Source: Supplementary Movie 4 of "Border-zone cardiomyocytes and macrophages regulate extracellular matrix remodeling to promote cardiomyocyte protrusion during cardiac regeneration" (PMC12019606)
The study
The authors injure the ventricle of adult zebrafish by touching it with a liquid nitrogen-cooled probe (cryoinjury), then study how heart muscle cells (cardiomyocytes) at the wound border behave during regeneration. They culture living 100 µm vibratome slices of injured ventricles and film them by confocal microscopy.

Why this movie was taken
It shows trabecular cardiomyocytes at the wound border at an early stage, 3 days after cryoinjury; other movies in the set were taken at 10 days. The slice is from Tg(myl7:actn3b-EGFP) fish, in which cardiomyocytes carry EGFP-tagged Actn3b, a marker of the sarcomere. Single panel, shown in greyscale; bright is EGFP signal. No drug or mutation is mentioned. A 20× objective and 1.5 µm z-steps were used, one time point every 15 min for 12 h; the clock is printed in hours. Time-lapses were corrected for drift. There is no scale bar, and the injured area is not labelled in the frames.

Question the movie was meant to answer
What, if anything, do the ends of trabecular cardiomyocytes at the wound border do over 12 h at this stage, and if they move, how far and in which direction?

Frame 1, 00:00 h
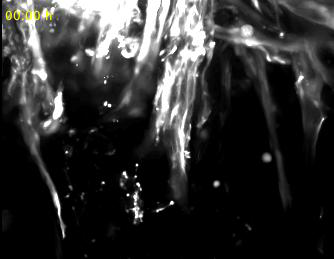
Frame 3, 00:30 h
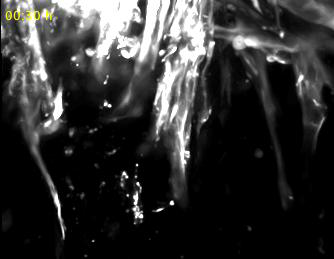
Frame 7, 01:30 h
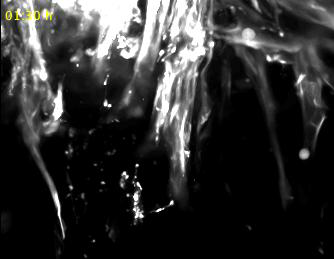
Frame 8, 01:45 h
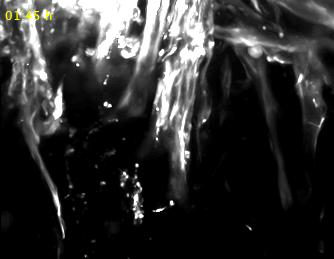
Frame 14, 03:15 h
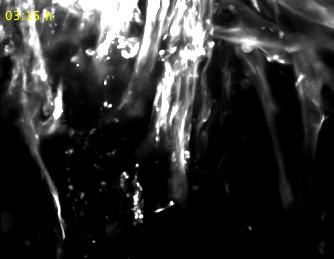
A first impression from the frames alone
Anchored debris and free-moving bodies occupy different sides of the central trabecula. Seen: small static EGFP specks and the beaded remnants lie almost entirely between the left tapered end and the central trabecula. The large round bodies that appear for single time points (for example 00:00, 00:15, 01:00 to 01:30, 02:00, 02:30, 03:00, 04:15) lie between the central trabecula and the rightmost edge, or beyond the central tip. The notes treat the unlabelled region as one presumed wound. Inference: it may be two compartments, solid injured tissue holding dead muscle on the left and fluid-filled lumen or a cut gap on the right. If so, the right-hand ends may face fluid with no substrate to invade, and their stillness says little about readiness to regenerate. Only the left tapered end and the left face of the central trabecula would then test invasion.

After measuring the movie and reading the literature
Drifting round bodies and fixed debris occupy separate gaps
In one living slice of injured zebrafish heart, fixed bright debris lies on one side of a muscle strand and loose round bodies drift on the other, which probably means that wound tissue fills one gap and fluid the other, but nothing in the movie stains tissue or fluid to prove it.

What cannot be tested comes first: this movie has one EGFP channel, no matrix or vessel label and no transmitted light, so which gap is tissue and which is fluid is inferred. It is also one slice, the only 3-day movie in the set.

The visible pattern is real. Of 17 strictly round transient bodies, 16 lie right of or beyond the central trabecula; the single left one sits on a flickering fixed speck. None of the 15 right-side bodies found by the first detector was re-found in place 15 min later. Clutter is not hiding them: copies of a real body added to the left gap were recovered 49 of 49 times. Fixed fragments show the reverse, 17 in the left gap against 1 in the right, and 82% of left detections recur within 4 px. One more round body, at the upper-right crossbar, changes side of that strand in 27 of 48 intervals, which suggests free space around it.

The ordinary biology fits. Histology of this injury shows blood-filled spaces between trabeculae and a lesion that holds debris. Wound tissue on the left and fluid on the right is my preferred reading, at about 0.6.

Several measurements go against it or narrow it. Sixteen of the 17 detections come within the first 3 h, and Movie 3 shows a similar early burst (23, 6, 2, 1 per quarter), so release during slicing is likely, though untested. Only about three bodies are seen at once. Fixed specks also occur beyond the right-hand tips. I had taken greater sway of the right strand as support, but once slow drift is removed it is 0.31 px against a 0.26 px noise floor, so I withdraw it. In Movie 3, drifting bodies and fixed fragments share the field, 21 px or more from an end the authors show protruding; depth there is unknown. Published lesions themselves contain blood and gaps, so fluid on the right would not place it outside the wound.

The claim that right-hand ends have nothing to invade is therefore not shown. The paper pools 76 ends from 5 ventricles with 41% net-zero, and I found no rule about what an end faces in the passages read or the Reporting Summary. Its only 3-day still appears to be the left end, beside fixed debris, so the illustrated case is not weakened. Whether right-hand ends were counted is unknown.

Verdict: a confirmed asymmetry in one slice with a probably ordinary cause; a caution for choosing ends to track, not evidence against the paper's conclusion.

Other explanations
1. Bodies drift in medium above or below the slice and seem confined because few were sampled (about 0.25). FOR: early burst shared with Movie 3; at most about 3 bodies at once. AGAINST: 1 of 17 on the left, and that one at a fixed speck; a body held near one strand for 12 h.
2. Both gaps are injured tissue, the right looser or poorer in muscle remains (about 0.1). FOR: fixed specks beyond right tips; published gaps and blood within lesions. AGAINST: no body re-found in place after 15 min.
3. Motile EGFP-positive cells (<0.05). FOR: macrophages carry cardiomyocyte-derived signal in Movie 5 (by eye). AGAINST: round outline, no linkable path at 15 min; sampling is too coarse to exclude it.
4. Compression, registration or display artefact (<0.03). AGAINST: bright bodies about 10 px wide; neighbouring tissue moves about 1 px or less.
Lumen versus slicing hole cannot be separated.

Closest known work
Nearest: PMC3075262 (opened, passages). Histology after cryoinjury: intertrabecular space filled with erythrocytes, 3 dpi inner lesion dominated by erythrocytes with debris near granulocytes, large tissue gaps and cardiomyocyte remnants at 7 dpi. Same: debris-bearing wound beside blood or open space. Left as new: seeing the two in one living slice by fixed versus drifting material, and the caution about which ends are tracked.
PMC8489017 (opened, passages): live slices of injured zebrafish hearts, proliferation; no drifting bodies in the passages read.
PMC12019606 (source, opened): does not report it.
PMC3078894 (search result only, not opened): cryoinjury infarct model.

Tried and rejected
Binomial test on side: detections are not independent. Sway as evidence of fluid: raw sd (0.49 px right, 0.11 px lower left) looked supportive, but detrended right 0.31 px is close to its 0.26 px noise floor; the floor patch itself includes early drifting bodies, so it may be somewhat high. The method does recover added 0.5 px sway (r=0.87). The right strand's slow shift of about 1 px in the first 3 h may be slice settling. Speed of bodies: not measurable at 15 min. Scale: matching the still by eye to its 20 um bar would give roughly 0.4 um per px; too rough to use. My first wording, that drifting bodies 'surround' the Movie 3 end, was too strong: those checked lie 21-102 px from its tip. Searches in checks gave no closer paper.

